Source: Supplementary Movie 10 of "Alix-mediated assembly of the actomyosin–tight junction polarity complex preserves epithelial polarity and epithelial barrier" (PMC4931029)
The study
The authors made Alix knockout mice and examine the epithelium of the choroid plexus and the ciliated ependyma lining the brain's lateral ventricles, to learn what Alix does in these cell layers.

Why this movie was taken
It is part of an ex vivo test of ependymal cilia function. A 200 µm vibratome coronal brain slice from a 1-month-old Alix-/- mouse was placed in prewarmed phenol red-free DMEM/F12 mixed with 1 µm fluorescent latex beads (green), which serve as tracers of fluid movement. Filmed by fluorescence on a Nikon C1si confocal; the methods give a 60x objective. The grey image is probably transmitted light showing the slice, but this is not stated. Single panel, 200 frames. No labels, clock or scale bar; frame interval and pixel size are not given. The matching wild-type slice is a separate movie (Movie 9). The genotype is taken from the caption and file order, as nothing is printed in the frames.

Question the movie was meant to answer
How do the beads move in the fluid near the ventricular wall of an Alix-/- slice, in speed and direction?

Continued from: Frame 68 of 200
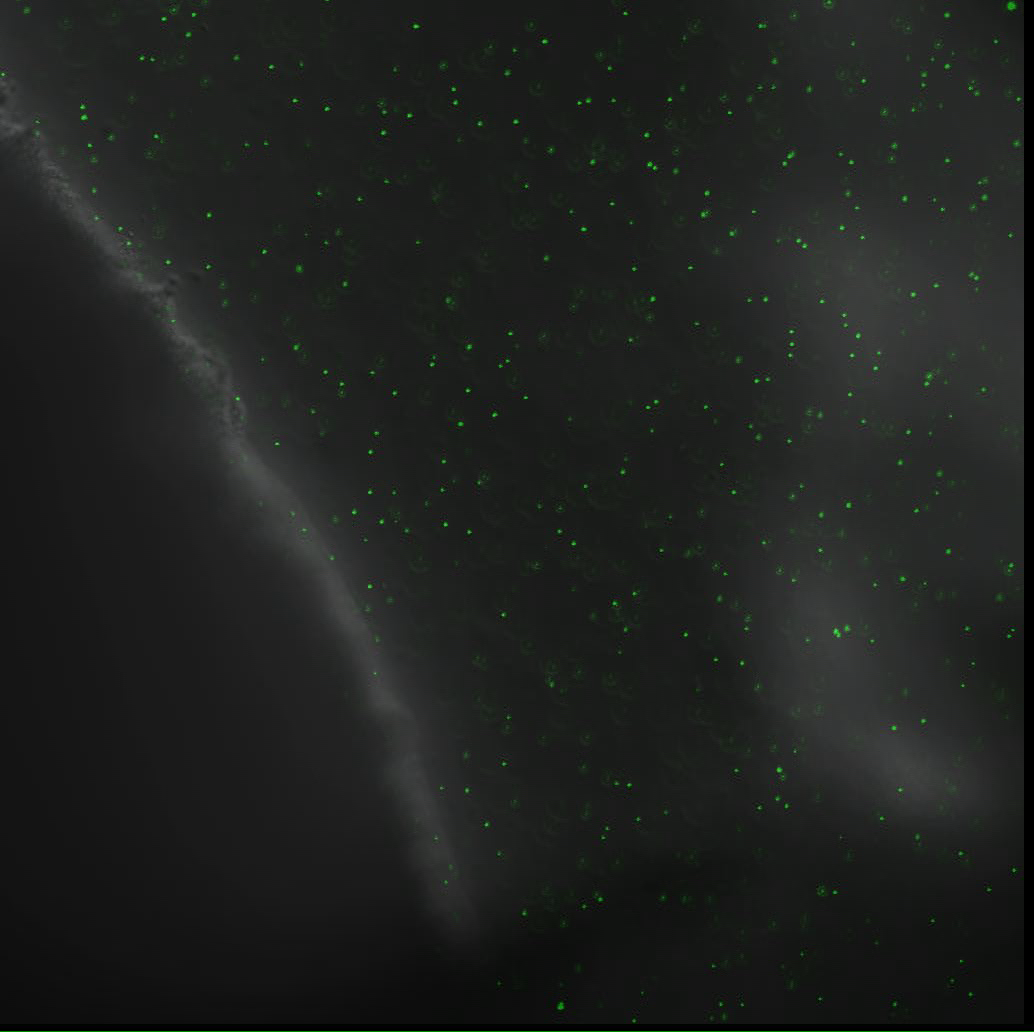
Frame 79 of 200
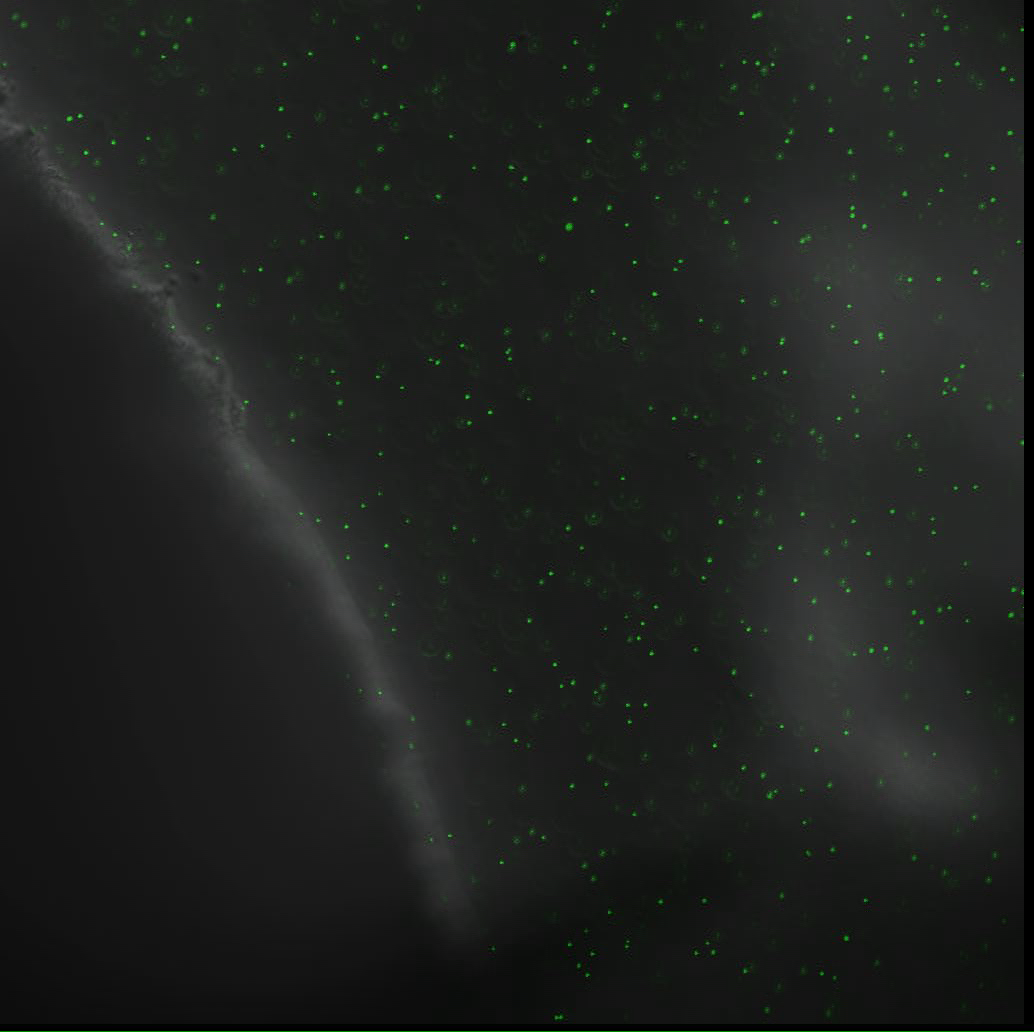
The fluid beside the Alix-deficient ependyma keeps the same slow outward drift, still without a fast stream along the ragged wall. A ringed, probably clumped object level with the tip, far across the fluid, travels about seven bead diameters away from the wall and past the tip in even steps, sharpening as it changes depth. The clump over the blurred tissue and a mid-fluid cluster go roughly the same way by four or five, whereas beads beside the ragged wall shift only one or two.

Drift thus strengthens toward the open fluid past the tip. The few beads near the lower smoother wall lag behind the gap at the tip's level, five or so diameters against eight or nine, as friction at an inactive surface would produce; vigorous aligned beating would not, though weak residual beating could be hidden.

High beyond the upper blurred tissue, the opposite drift continues at about three diameters, and some beads go six, so the split persists while the middle stays almost still.

The clump opens into a row of separate beads, so they were crowded rather than firmly stuck together, probably parted by Brownian motion and shear.

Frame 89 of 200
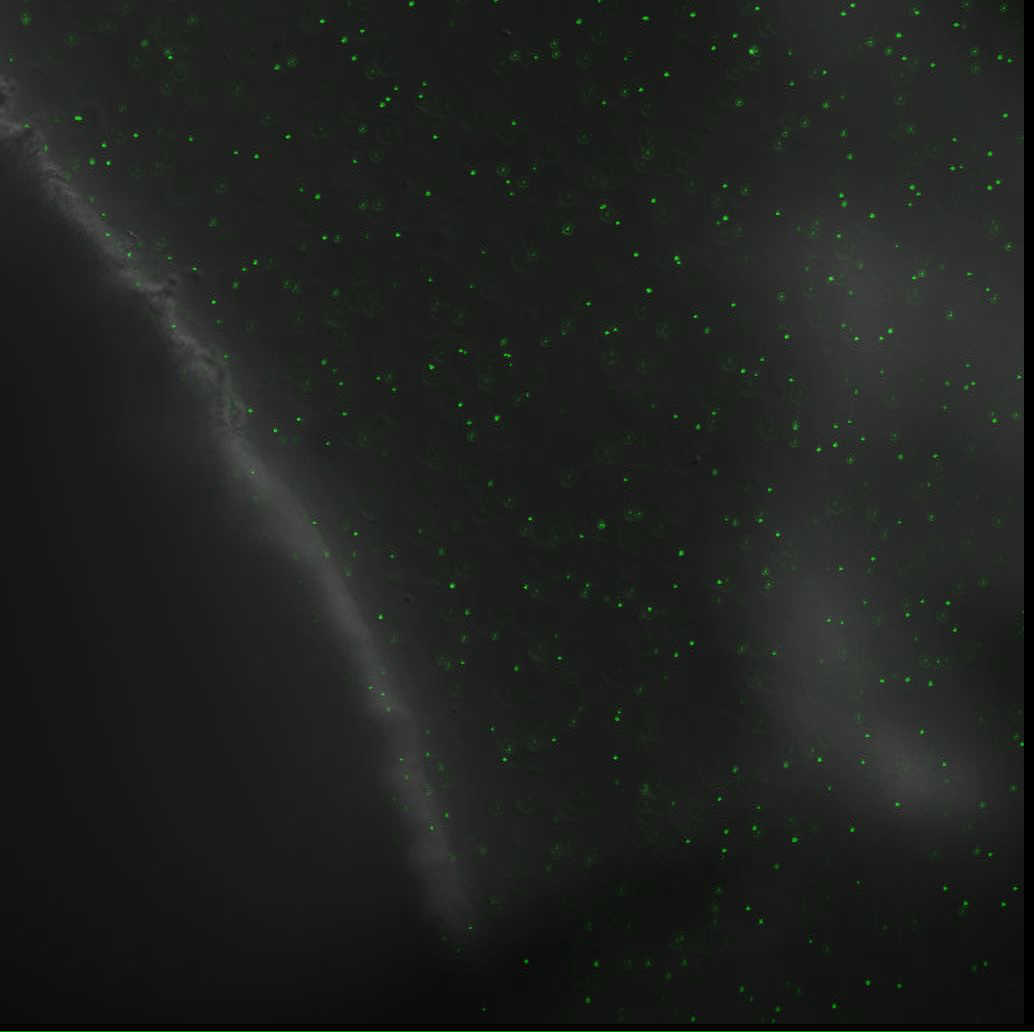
The fluid beside the Alix-deficient ependyma shows a nearly still zone reaching well into the ventricle, with drift quickening toward the free tip and, in the opposite direction, beyond the upper blurred tissue. Beads along the ragged wall shift about one diameter, and so do recognisable groups in mid-fluid at a similar level, while a large bright object there stays in place and blurs into a ring, so it has probably changed depth. Toward the tip, the clump beyond the blurred tissue moves about seven diameters past the tip and away from the wall in even steps, and a row of three follows by four or five, spreading apart. At the other end, beads go about three diameters back up the ventricle.

Speed here depends on position along the ventricle as well as on distance from the tissue, so wall friction alone cannot explain it. Fluid welling in from another depth and spreading outward would stretch the row like this; convection could drive it.

Beads near the lower smoother wall move about four diameters toward and past the tip, again without a lead over the gap. The wall shows no sign of a strong aligned ciliary stream.

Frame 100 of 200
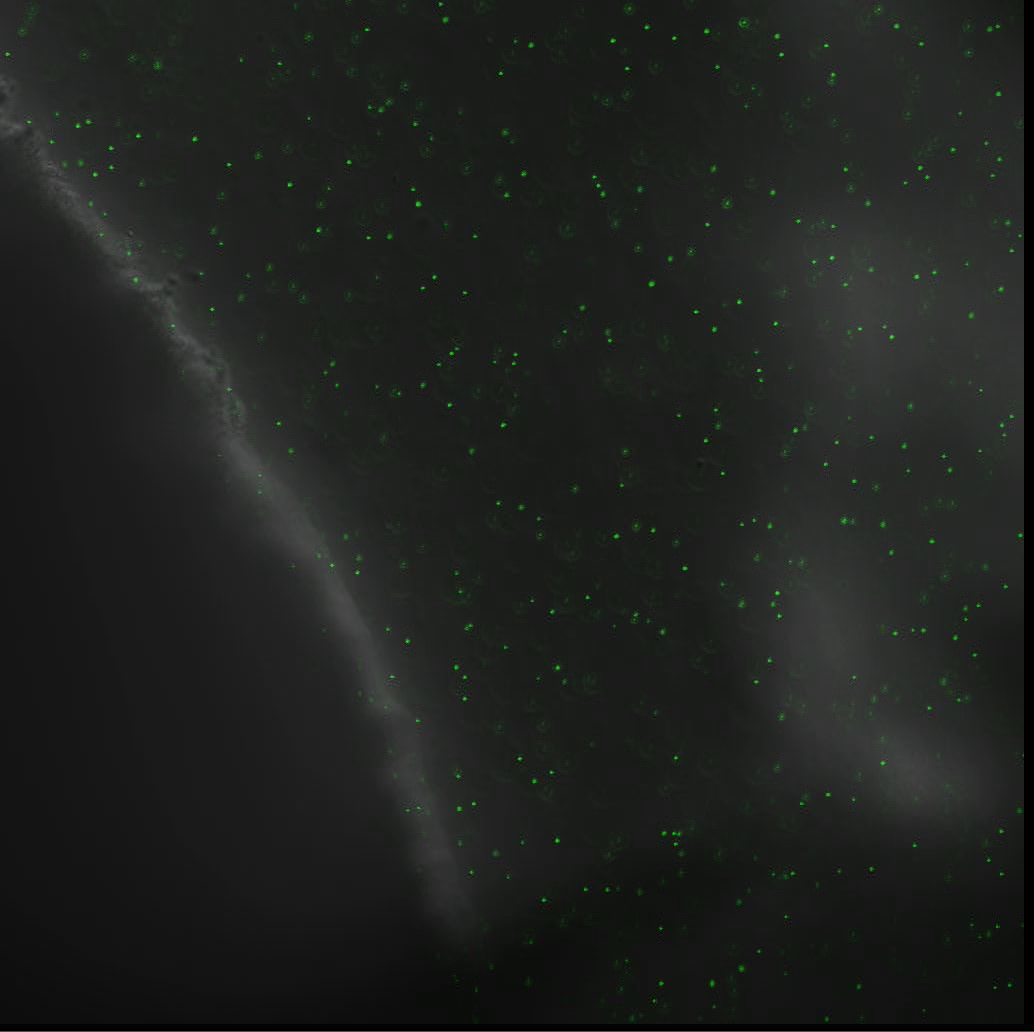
The fluid beside the Alix-deficient ependyma keeps its graded, slow drift, nearly still along the ragged wall and speeding up toward and beyond the free tip. Recognisable beads beside that stretch shift only about one or two diameters, and a bright mid-fluid bead at a similar level two or so. Level with the smoother wall, a bead in open fluid goes two to three diameters and a group beside the blurred tissue about three, whereas a ringed clump near the tip's level travels about seven past the tip and away from the wall, without bursts. Beyond the upper blurred tissue the opposite drift reaches about four.

This gradient in both directions supports my reading that fluid spreads and quickens from a quiet middle, as slow convection could produce. It gives no sign of strong aligned cilia: beads near the lower smoother wall cover about four or five diameters while the gap at the tip's level covers eight, so the layer next to the cells is slower, not faster. Weak pumping could still be hidden.

The ringed clump sharpens into several separate points, so it changed depth relative to the focal plane and was probably a loose group of beads.

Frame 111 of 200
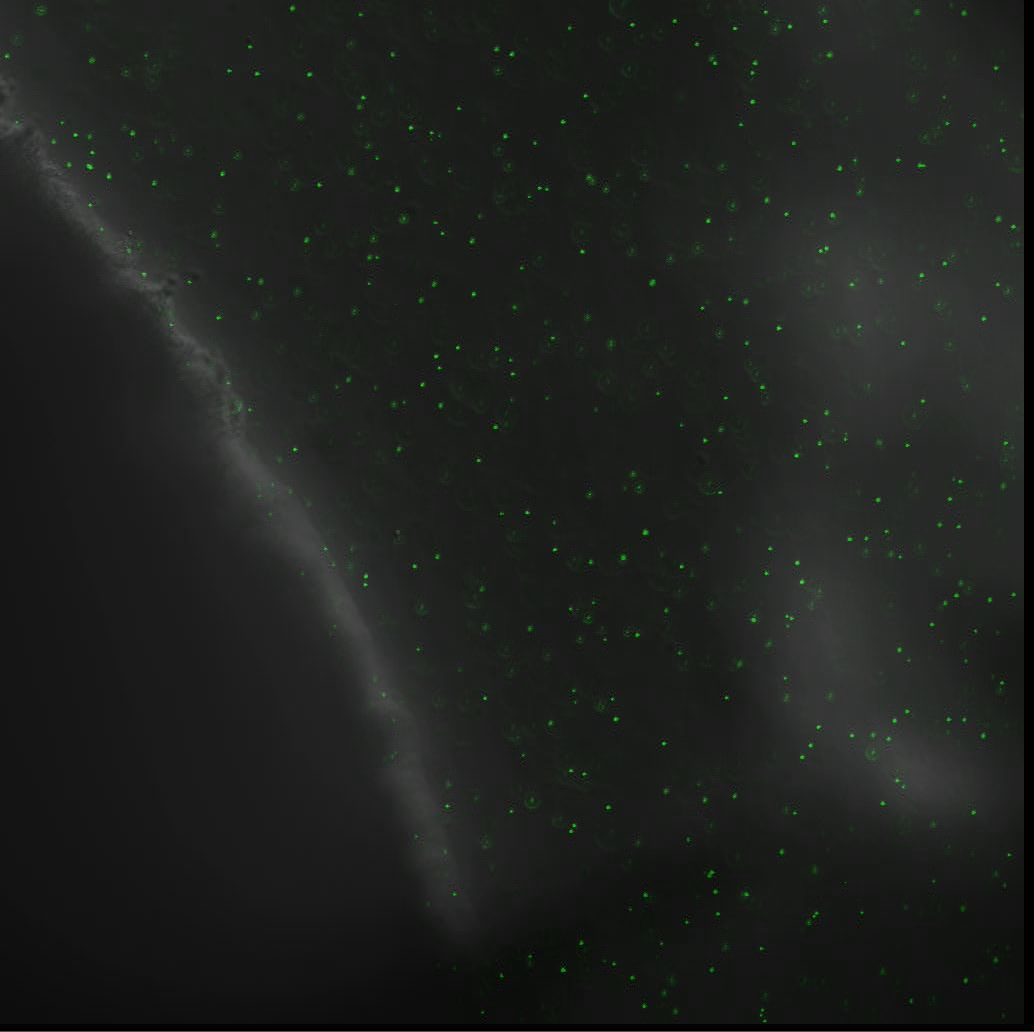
The fluid beside the Alix-deficient ependyma keeps the same graded drift, with no fast stream developing along the ragged wall. The bead groups between mid-fluid and that wall hold nearly the same positions for 11 frames, and a bright mid-fluid bead slips three or four diameters toward the wall and the tip. Level with the smoother wall, a row of beads in open fluid moves one or two diameters, and beads beside the blurred tissue about three. The loose clump beyond the tip travels some eight in even steps, past the tip and away from the wall, and beads beyond the upper blurred tissue about four the opposite way.

The pace is much like the last interval's. Viscosity quickly damps stirring in so narrow a gap, so something is probably still pushing the fluid rather than leftover motion from mounting. Thermal convection or evaporation is probable; cilia out of view could contribute. Along the lower smoother wall the few traceable beads move five or six diameters, behind the eight of the gap, so strong pumping there is unlikely. Several beads over the lower blurred tissue sharpen while the wall's focus holds, so some movement through depth accompanies the drift.

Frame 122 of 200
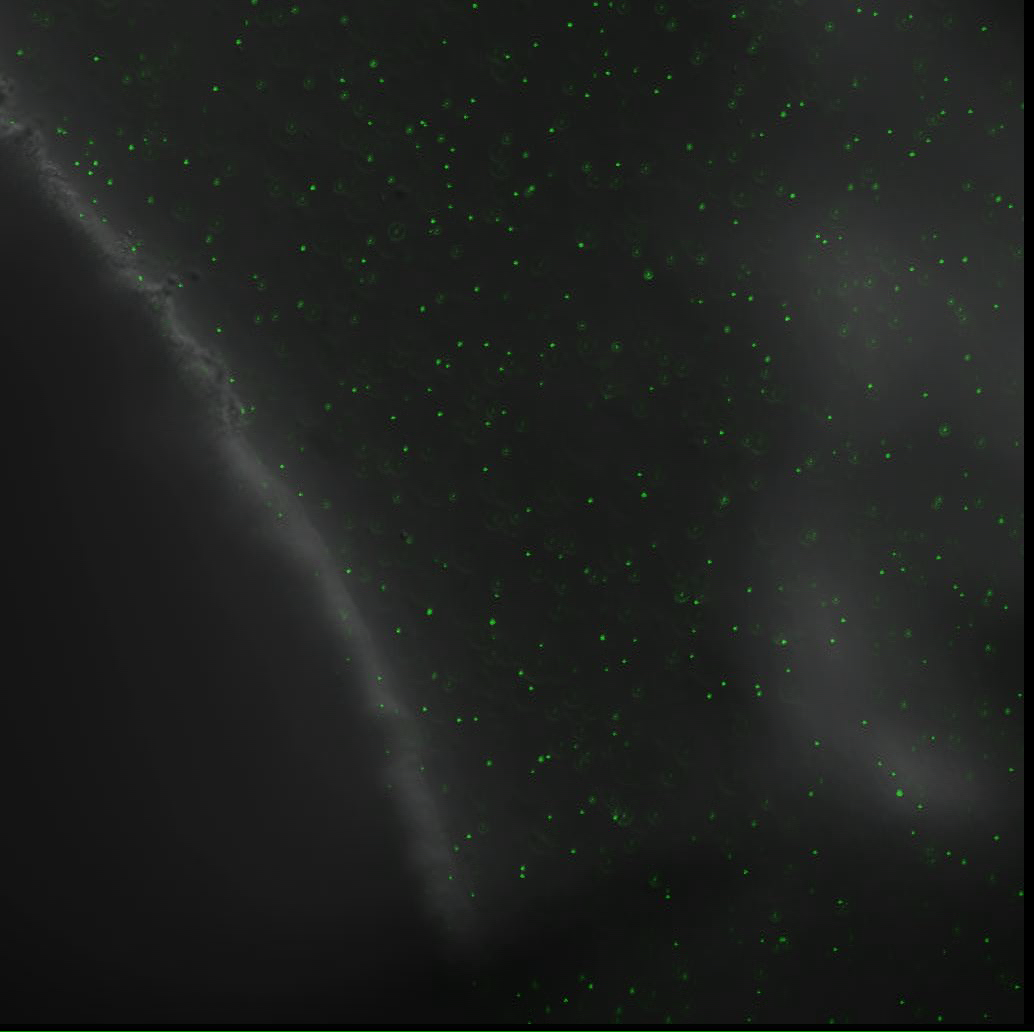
The Alix-deficient ependyma still drives no visible fast stream, although fluid a little way off the smoother wall's end is mobile. A ringed object beside this end sharpens into a bead pair and drifts about seven bead diameters past the tip and away from the wall. A ringed, probably clumped object over the lower blurred tissue travels a similar distance, also brightening as it nears focus. Both move in small, even steps, so neither shows a burst of transport. Mid-gap beads at the tip's level go about nine, and the few traceable beads nearest the lower smoother wall only about five.

Beads along the ragged stretch shift only one or two diameters, while the bright mid-fluid bead moves about as little, back up the ventricle, and blurs into a ring. Beyond the upper blurred tissue, beads go about four the opposite way to the tip's outflow.

A flow fastest in the gap and slower beside both tissues fits a shared outflow, probably convection slipping around the free wall. Strong cilia should give the nearest beads an advantage, and they lag instead. Weak or misaligned beating there could still add to the drift.

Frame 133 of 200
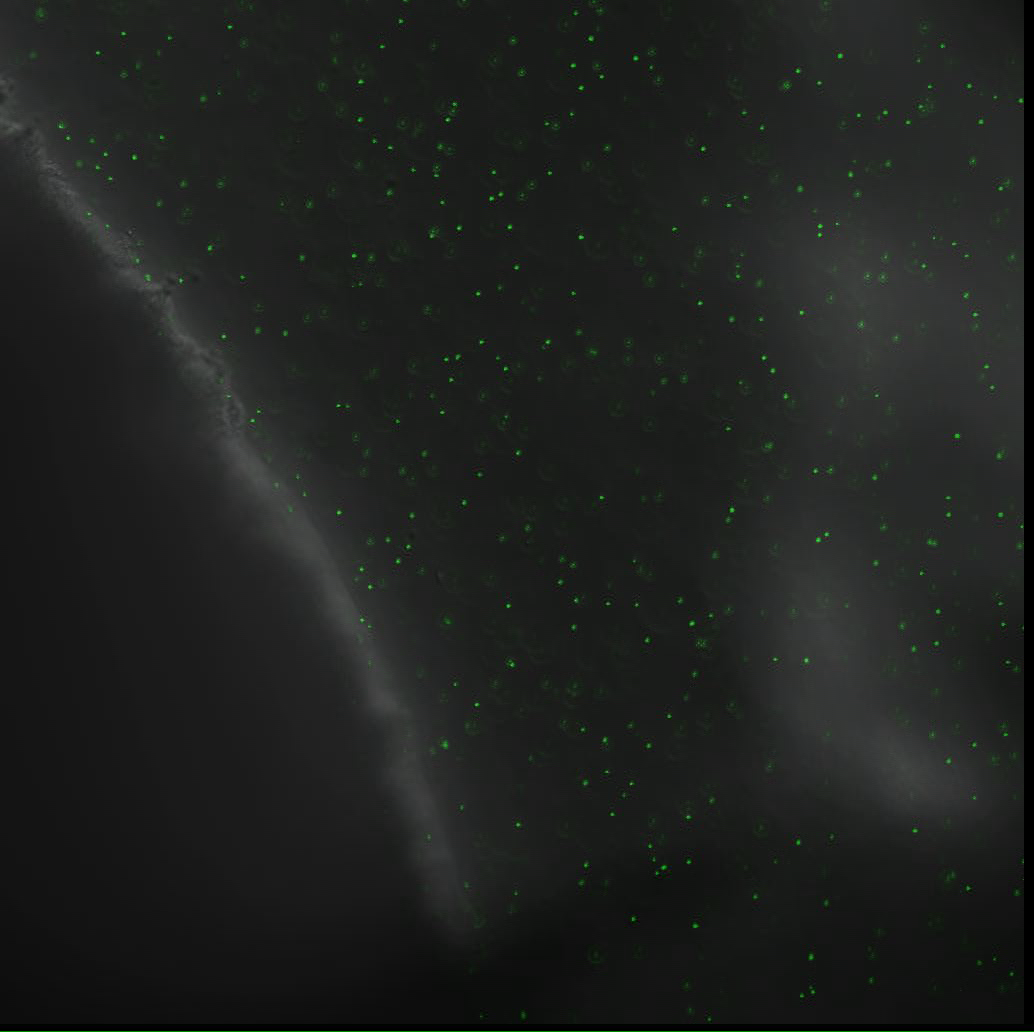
The fluid beside the Alix-deficient ependyma still drifts without a fast wall stream, and the quickest bead paths lie in mid-gap near the level of the tip. There a ringed cluster and a probably clumped object below it each move about nine or ten bead diameters past the tip and away from the wall, while a bright bead over the lower blurred tissue moves six or seven. Just off the tip a bead goes six or seven, and beads near the upper smoother wall about two. Beads along the ragged stretch shift only one or two, and a bright bead and its neighbours in the upper mid-fluid hardly more. Beyond the upper blurred tissue, beads continue back up the ventricle by about four.

A maximum between the tissue surfaces would fit fluid pushed through the gap by convection and slowed by friction at its sides, whereas strong aligned cilia should put it near the wall. Depth differences between beads weaken that comparison, so feeble pumping remains possible.

The cluster opens into separate beads as it travels, as shear and Brownian motion would produce.

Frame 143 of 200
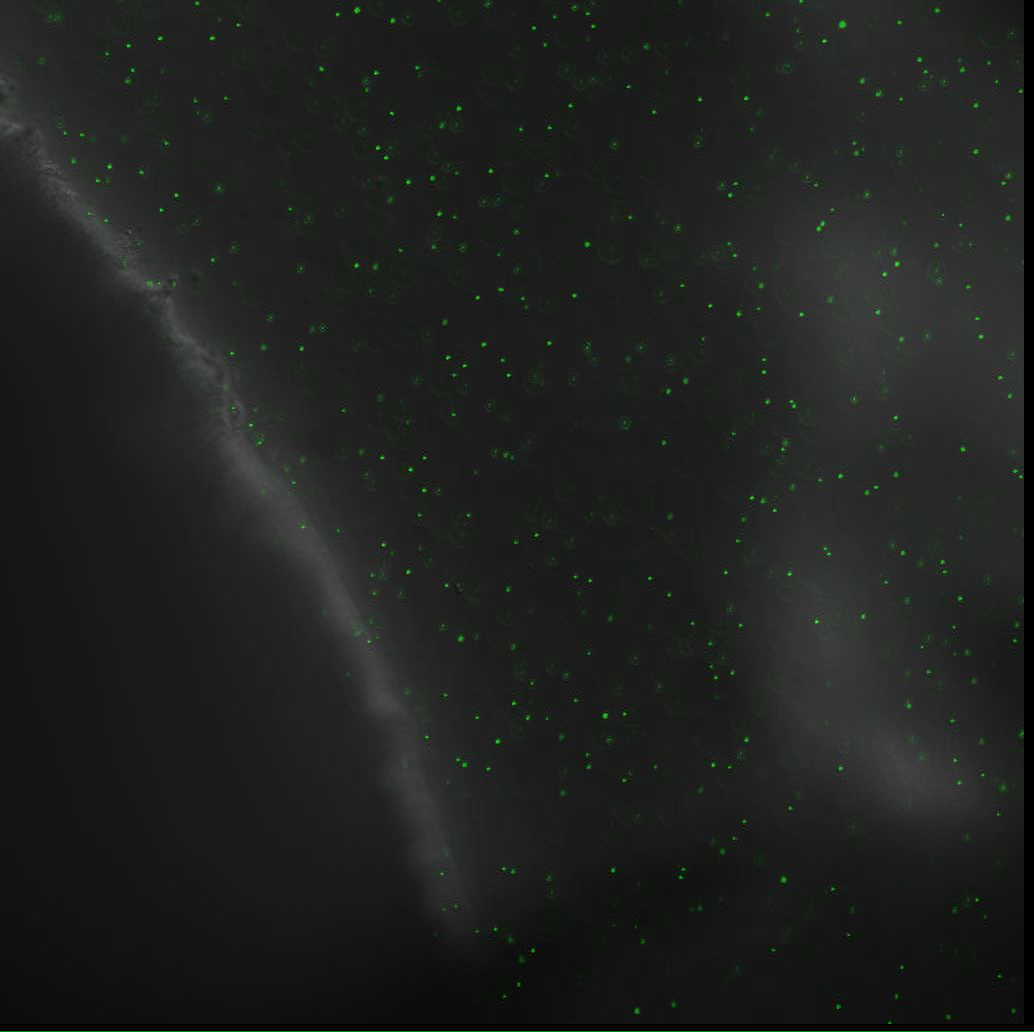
The fluid beside the Alix-deficient ependyma still drifts apart in opposite directions, with no fast stream at the wall, and its quiet middle now changes course. Beads in the upper mid-fluid, which had been slipping toward the wall, turn toward the tip instead, by about one diameter. Beyond the upper blurred tissue, a bright object creeps five or six back up the ventricle in small steps, as its neighbours do. Toward the tip, a mid-gap cluster and a large, probably clumped object move some six to eight the other way. Beads by the ragged wall shift only two or three.

The nearly still zone has therefore probably moved up and toward the wall, as a slowly shifting convection cell could do; cilia fixed in place would not readily cause this. Fluid entering from another depth would also explain why the large object sharpens from a ring while the wall's focus holds.

A bead some eight diameters off the smoother wall travels about five, and the beads nearest the upper smoother wall only two or three, no faster than mid-gap beads. Strong, aligned cilia there look unlikely, though weak beating could contribute.

